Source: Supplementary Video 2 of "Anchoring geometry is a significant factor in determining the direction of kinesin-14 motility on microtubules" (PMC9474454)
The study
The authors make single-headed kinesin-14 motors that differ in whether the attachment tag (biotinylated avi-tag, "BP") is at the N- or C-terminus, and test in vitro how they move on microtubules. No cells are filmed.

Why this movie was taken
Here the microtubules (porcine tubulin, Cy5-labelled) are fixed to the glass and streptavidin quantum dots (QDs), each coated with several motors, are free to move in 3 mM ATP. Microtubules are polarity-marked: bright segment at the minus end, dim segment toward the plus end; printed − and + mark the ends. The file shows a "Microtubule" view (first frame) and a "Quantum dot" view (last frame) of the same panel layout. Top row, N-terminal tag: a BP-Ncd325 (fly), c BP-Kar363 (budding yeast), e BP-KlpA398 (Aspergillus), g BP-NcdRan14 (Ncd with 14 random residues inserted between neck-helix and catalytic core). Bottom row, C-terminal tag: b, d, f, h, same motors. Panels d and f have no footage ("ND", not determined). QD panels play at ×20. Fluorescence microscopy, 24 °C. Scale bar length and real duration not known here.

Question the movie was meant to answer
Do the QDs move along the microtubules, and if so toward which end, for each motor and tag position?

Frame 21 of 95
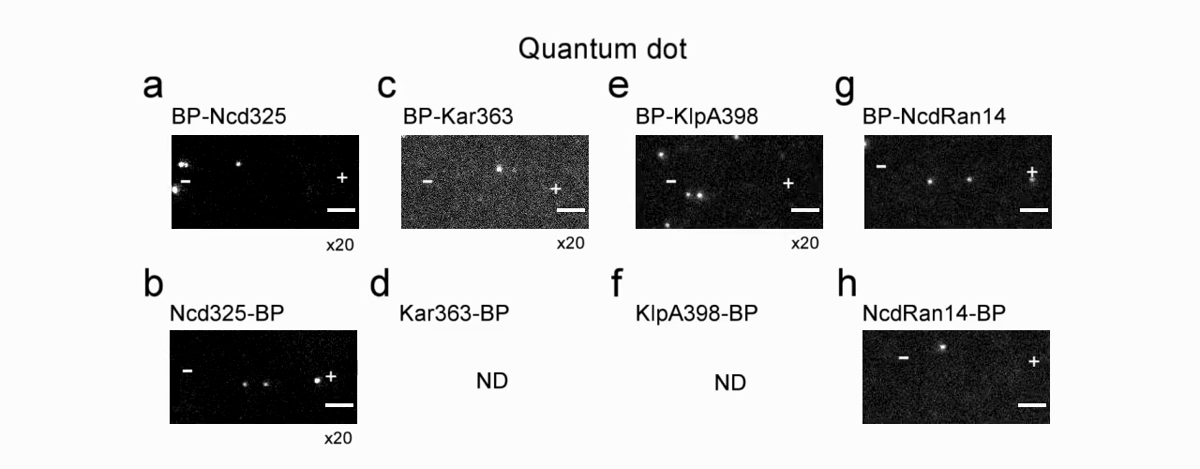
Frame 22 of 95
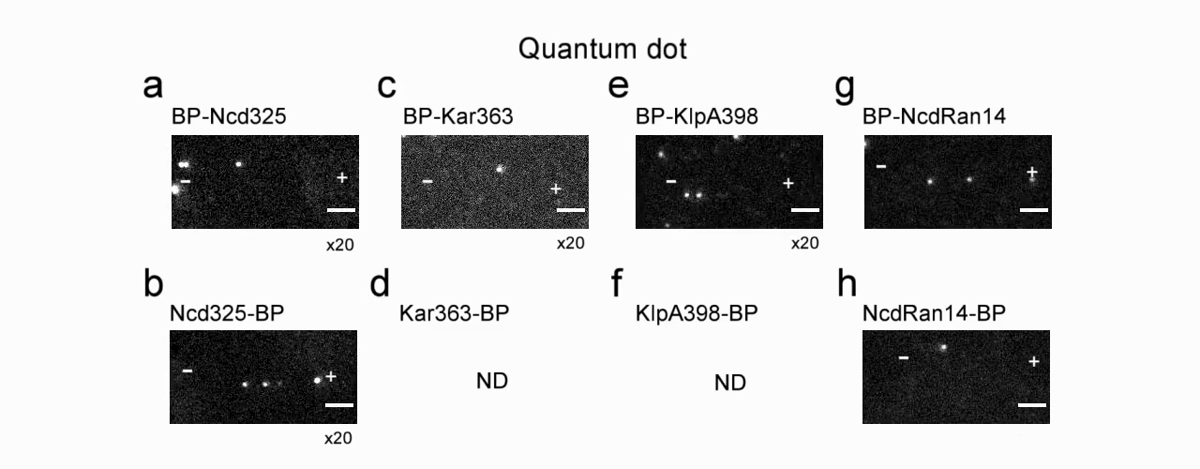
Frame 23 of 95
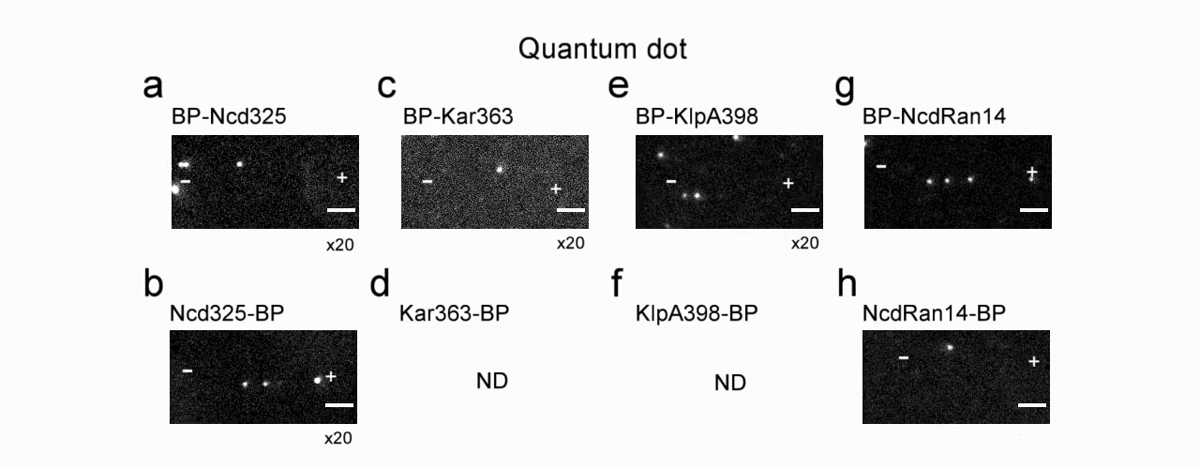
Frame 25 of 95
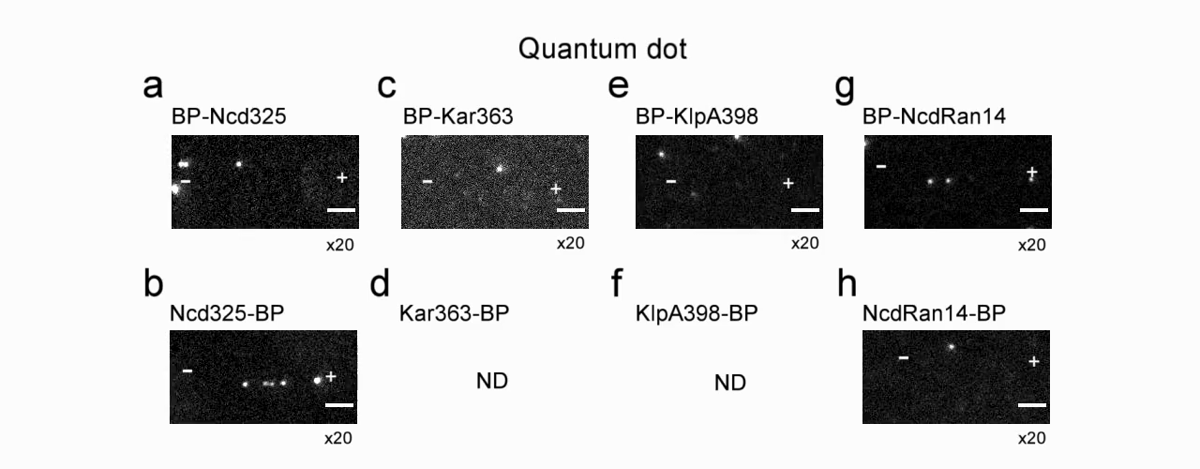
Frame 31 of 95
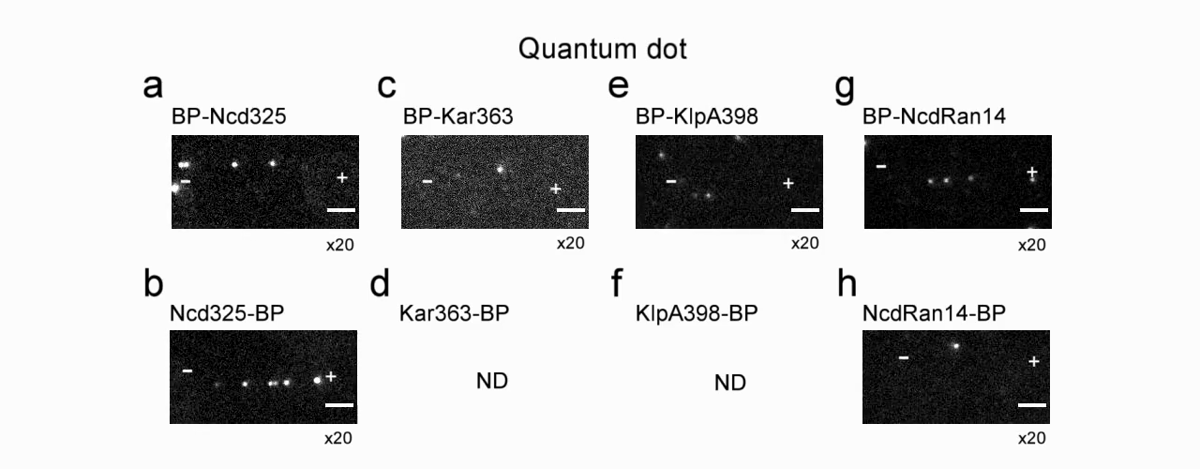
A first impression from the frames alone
Neck-tagged NcdRan14 creeps plus-ward, although the tag is on the end that carries unmodified Ncd minus-ward. Seen: the more plus-ward dot shifts plus-ward at almost every long interval, ending about 0.6 bar away. Its partner gains about 0.4 bar, much of it in a late jump. The plus-end spot moves less, so common drift does not cover all of it. Inference: once the insert uncouples neck from core, the core's own plus-ward displacement can show even through an N-terminal tether. The creep is several times slower than with the C-terminal tag, as expected if a floppy linker transmits the stroke poorly. A diffusive part remains, because a third dot slipped minus-ward before it vanished.

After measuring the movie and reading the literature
Altered-neck motor creeps slowly toward microtubule plus end
A dot carrying a fly kinesin-14 held by its usual end, but with an insert in its neck, creeps slowly toward the microtubule plus end instead of the minus end; the source paper already reports, measures and explains this.

Kinesin-14 motors held by their N-terminus normally walk to the microtubule minus end. NcdRan14 keeps that attachment but carries 14 extra residues between neck-helix and catalytic core. The first reader saw two dots in panel g creep the other way.

What could not be tested comes first: there is no non-ATP control, no second insert, and no certain glass-fixed mark in this panel. The mechanism is therefore the authors' inference, not something this movie shows.

In the pixels, 1 of 3 dots shows clear directed creep. Only every second frame is new; an inferred 2 s interval gives approximately the published speeds in panels a and h, and fixed dots stay near zero. The plus-ward dot gained 1.19 um raw and 0.86 um after subtracting the plus-end spot (12.8 nm/s, p=0.03), steadily in all three thirds. The second gained 0.85 um raw but 0.52 um corrected, which a random walk would also give (p=0.21); most came in one 0.3-um jump at frame 87. The third slipped minus-ward and vanished. The dots also shift sideways unequally, so the filament may flex and the correction is imperfect. The reader's 0.6 and 0.4 bar are uncorrected; corrected values are about 0.43 and 0.26.

The direction repeats in the one other movie opened. In Movie 1 panel g, one microtubule glides about 2 um bright minus end first past a spot that stays put, as a plus-end motor would drive it.

The paper reports all of this. A Results heading names the slow plus-end movement; 9 of 9 dots on polarity-marked microtubules went plus-ward, averaging +10 nm/s against +69 with the C-terminal tag, and 63 of 68 microtubules agreed in gliding. Five did not, and 17 of 91 did not glide. Histograms, a kymograph, the construct table and the movie legend show the same. The Discussion gives the reader's core explanation: with neck coupling lost, the core's own plus-end bias shows. A floppy linker as the cause of slowness is not tested; the authors stress better amplification by the C-terminal neck-mimic.

The only leftover is one hop and one slip. Brightness did not change across the hop, and the double spot came two images later, so a hop by one dot is more likely than a merger. The paper analysed only dots moving over 0.25 um, which could hide such behaviour. But the cleanest dot crept steadily, and two events in a drifting panel are too few. Interest is low.

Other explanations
Drift or filament shift: for, the plus-end spot moves +0.33 um and all dots shift upward unequally. Against, the plus-ward dot keeps +0.86 um after subtraction, at a steady rate; spot-to-spot step correlations are weak (-0.23 to 0.23). It supplies about 28% (plus-ward dot) and 39% (minus-ward dot) of raw motion; sole cause for the plus-ward dot about 10%. If the plus-end spot is itself motile, the correction is too large.
Unbiased diffusion: not excluded for the minus-ward dot (p=0.21) and fits the third dot; sole cause for the plus-ward dot about 5% (p=0.03 after correction). For the construct, selection above 0.25 um could enrich movers but would not by itself make 9 of 9 plus-ward.
Jump at frame 87: a detachment-rebinding hop about 60%. A second QD merging is weakened as its cause, because brightness is unchanged across the jump (253 to 254); a double spot and brighter fit (280) appear only at frame 91, two images later.
Bias made by this particular inserted peptide: about 20%; not tested. ncd-ran12 does not settle it, because its random sequence is nearly the same.

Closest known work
PMC9474454, the source paper (opened): same movie, construct, direction, slowness and mechanism; nothing new is left except one hop and one slip. Its reference 28, dimeric ncd-ran12 (not opened; read through PMC9474454): slow plus-end motion, two-headed. PMC2922096 (opened): nearest outside paper opened; a review stating that mutating the kinesin-14 head-tail junction gives plus-end motility; no N- versus C-tethered monomers. PMC5216134 (opened, passages): KlpA dimer goes plus-ward on single microtubules through its tail; different mechanism. PMC11055046 and PMC3499263 (not opened, search summaries only): modelling of kinesin-14 direction.

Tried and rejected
Drift as the whole cause (subtraction leaves +0.86 um for one dot). Printed plus sign biasing the plus-end fit (masked). Tracker bias (opposite signs in panels a and h, near zero for fixed dots). Clipped left-edge blob as fiducial (moves up about 1 px; x not measurable). First automatic seed tracking in Movie 1 failed; redone with a fixed reference. Second QD merging as cause of the frame-87 jump: my first report leaned on the double spot, but it appears after the jump and brightness did not change. My first report also used ncd-ran12 against a peptide-specific effect; withdrawn after seeing the sequences. Five literature searches found nothing closer.

